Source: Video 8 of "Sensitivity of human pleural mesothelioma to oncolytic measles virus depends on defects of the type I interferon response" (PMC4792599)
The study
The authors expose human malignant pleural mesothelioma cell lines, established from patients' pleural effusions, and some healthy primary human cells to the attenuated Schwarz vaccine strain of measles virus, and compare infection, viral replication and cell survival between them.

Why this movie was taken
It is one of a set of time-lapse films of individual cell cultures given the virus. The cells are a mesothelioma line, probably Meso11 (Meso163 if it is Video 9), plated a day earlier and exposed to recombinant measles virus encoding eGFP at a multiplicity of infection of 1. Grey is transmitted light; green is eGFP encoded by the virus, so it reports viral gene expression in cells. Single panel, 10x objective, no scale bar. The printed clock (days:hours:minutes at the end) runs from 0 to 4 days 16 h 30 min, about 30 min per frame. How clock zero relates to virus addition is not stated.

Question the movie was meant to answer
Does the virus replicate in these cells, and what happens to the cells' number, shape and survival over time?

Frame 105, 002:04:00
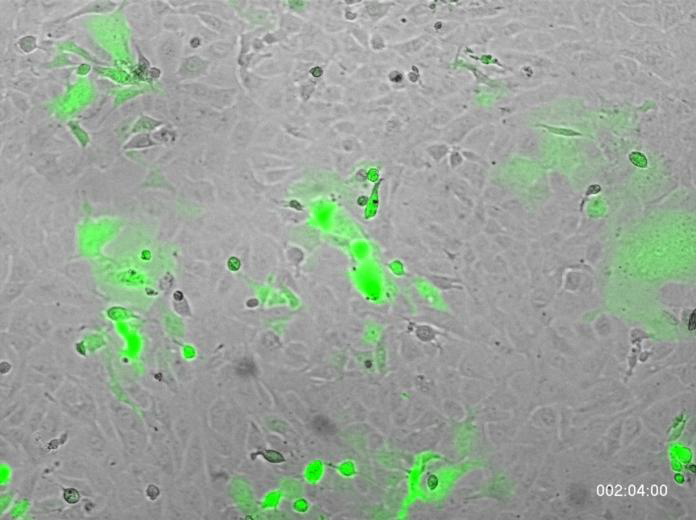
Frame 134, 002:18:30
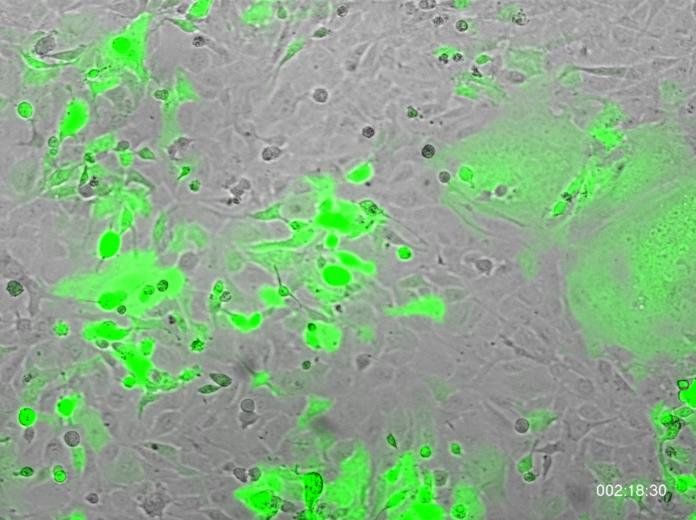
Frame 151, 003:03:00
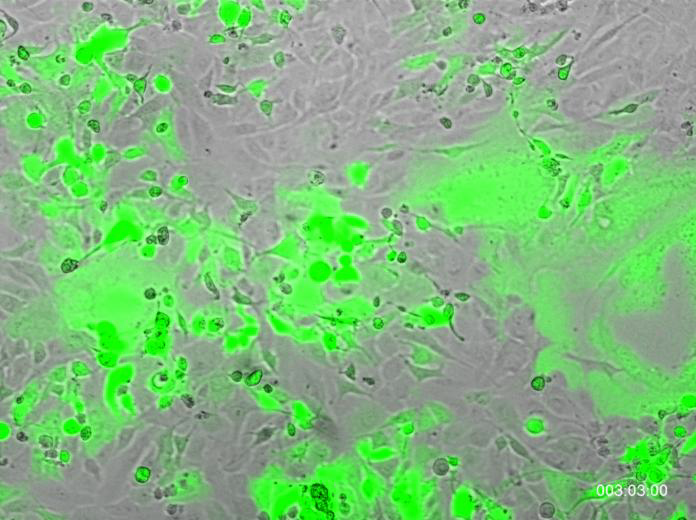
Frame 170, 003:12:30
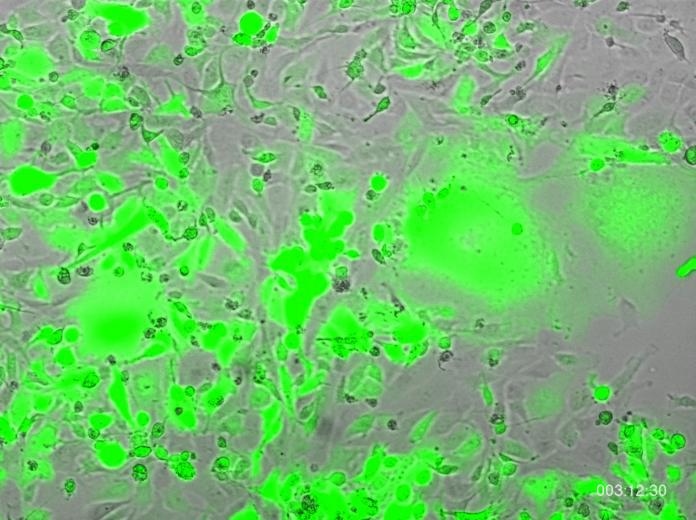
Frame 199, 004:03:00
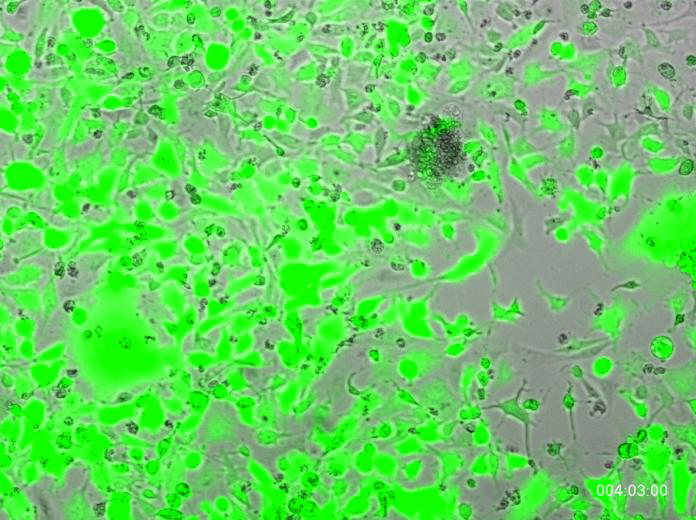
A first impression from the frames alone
Bright spindle and round infected cells sit on the giant syncytium for many hours without merging. Seen: strongly eGFP-positive, sharply outlined cells lie over the upper right fused area at frames 123-161 while the cytoplasm around them stays much dimmer. Known: measles H can down-regulate CD46 on infected cells. Inference: already infected cells may become poor fusion partners, so early infection could protect a cell from absorption. They may instead simply crawl on top with little contact.

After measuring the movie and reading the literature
Some infected cells linger unmerged on fused cells
In one film, two of four followed bright measles-infected tumour cells stayed separate on or at the edge of a giant fused cell for about ten hours, but a cell without green signal also stayed separate for hours, so the film does not show that infection is what kept them apart.

The test that would decide this, receptor staining with labelled naive and infected cells, cannot be done on these films, and the counts are small. What follows is therefore a confirmed sight and an unsupported cause.

Measles-infected mesothelioma cells fuse into flat green sheets. I followed four bright bodies on or at the right-hand sheet. Two stayed distinct: a round cell in frames 150-175, and a cell on the left lobe in frames 127-146 that later lay at its edge. The round cell's core read 242-253 against a surround of 76-181, with saturation, and its area stayed 128-151 px. Between frames 163 and 164 two bright bodies became one, so only 6.5 h of its track is free of doubt, though size favours the same cell through 12.5 h. The third body, a spindle, vanished at frame 164. The fourth dimmed from 155 to about 90-97 and blurred into the sheet. Either may have fused.

The proposed cause is that infection makes a cell a poor fusion partner. For it: two of four bright cells persisted, and vaccine-type virus is reported to lower surface CD46. Against it: the one grey cell followed also stayed unfused for 6.5 h, its core -2 to 19 against 44-96 around it, and a grey cell in s008 did likewise. Yet grey cells may be infected without visible eGFP, and this one may lie in a gap. In s005, one bright patch and one dimmer green mass reached equal signal between frames 102 and 108 (240 and 179 to 199 and 197). That is a single event in another cell line; it shows infected masses can merge and that mixing is detectable. In the main film the two green lobes touch optically but stay unequal in brightness, so this does not count as mixing.

The simplest reading is incomplete, patchy fusion: cells with little contact stay apart for some time, and rounded cells look brighter than a thin sheet. This is inference; one widefield plane cannot place a cell above or within the sheet.

The paper reports syncytia, population CD46 and mean fluorescence per field for these films, including supplemental Fig. 1, but no single-cell fates in what I read. The nearest opened paper is a receptor review, PMC5035964. Six searches found no identical description. Interest is low: a few cells, one film, partial repeat in 1 of 4 others.

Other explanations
(1) CD46 loss on already infected cells lowers fusion. For: vaccine or laboratory strains are reported to lower CD46; 2 of 4 bright cells persisted; Meso11 growth is delayed by anti-CD46. Against: 1 of 1 followed grey cell persisted too; 1 infected-infected merger in s005; edge cell (d) probably merged. None of these excludes a partial effect. Probability 0.2. (2) Low CD46 or other lasting fusion defect in a minority, infected or not. For: would cover grey and bright survivors. Against: nothing measured; Meso11 is CD46-high as a population. Probability 0.12. (3) Bodies are thick or dying parts of the syncytium. For: cell A is round and some neighbours became granular. Against: tails, sharp borders, independent motion. Probability 0.06. (4) Display artefact: saturation and varying transmitted light exist but cannot make edges or motion. Probability 0.02.

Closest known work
PMC5035964 (opened, down-regulation passages): nearest. Review saying laboratory-adapted strains down-regulate CD46 and citing H residues governing fusion and CD46 loss; same proposed mechanism, no cells followed on syncytia in those passages. PMC4792599 (source, opened): same film set, syncytia and CD46, no single-cell fates. PMC8472861 (opened, passages): henipavirus syncytia, functional receptor as main driver of fusion. PMC6723339 (search opening only): BST2 reduces measles syncytia. What is left as new: only a description of a few separate cells on one measles syncytium; six keyword searches in an open subset found no such description, which is weak evidence of novelty.

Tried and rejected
Automatic tracking of cell A failed after frame 158; replaced by hand seeds and checked by a fixed-rule segmentation, which also exposed the 163-164 ambiguity. The loss of the spindle is not counted as fusion. Fading of the edge cell is not counted as proven fusion: its value levels at 83-102, still above the lobe body. Continuity of the two right-hand lobes (threshold 50 from frame 124) is optical only; their signals stayed unequal, e.g. 64 against 125 at frame 163, so it is not used as proof of mixing. An earlier draft said infected masses merge readily; that rested on one event and is withdrawn.

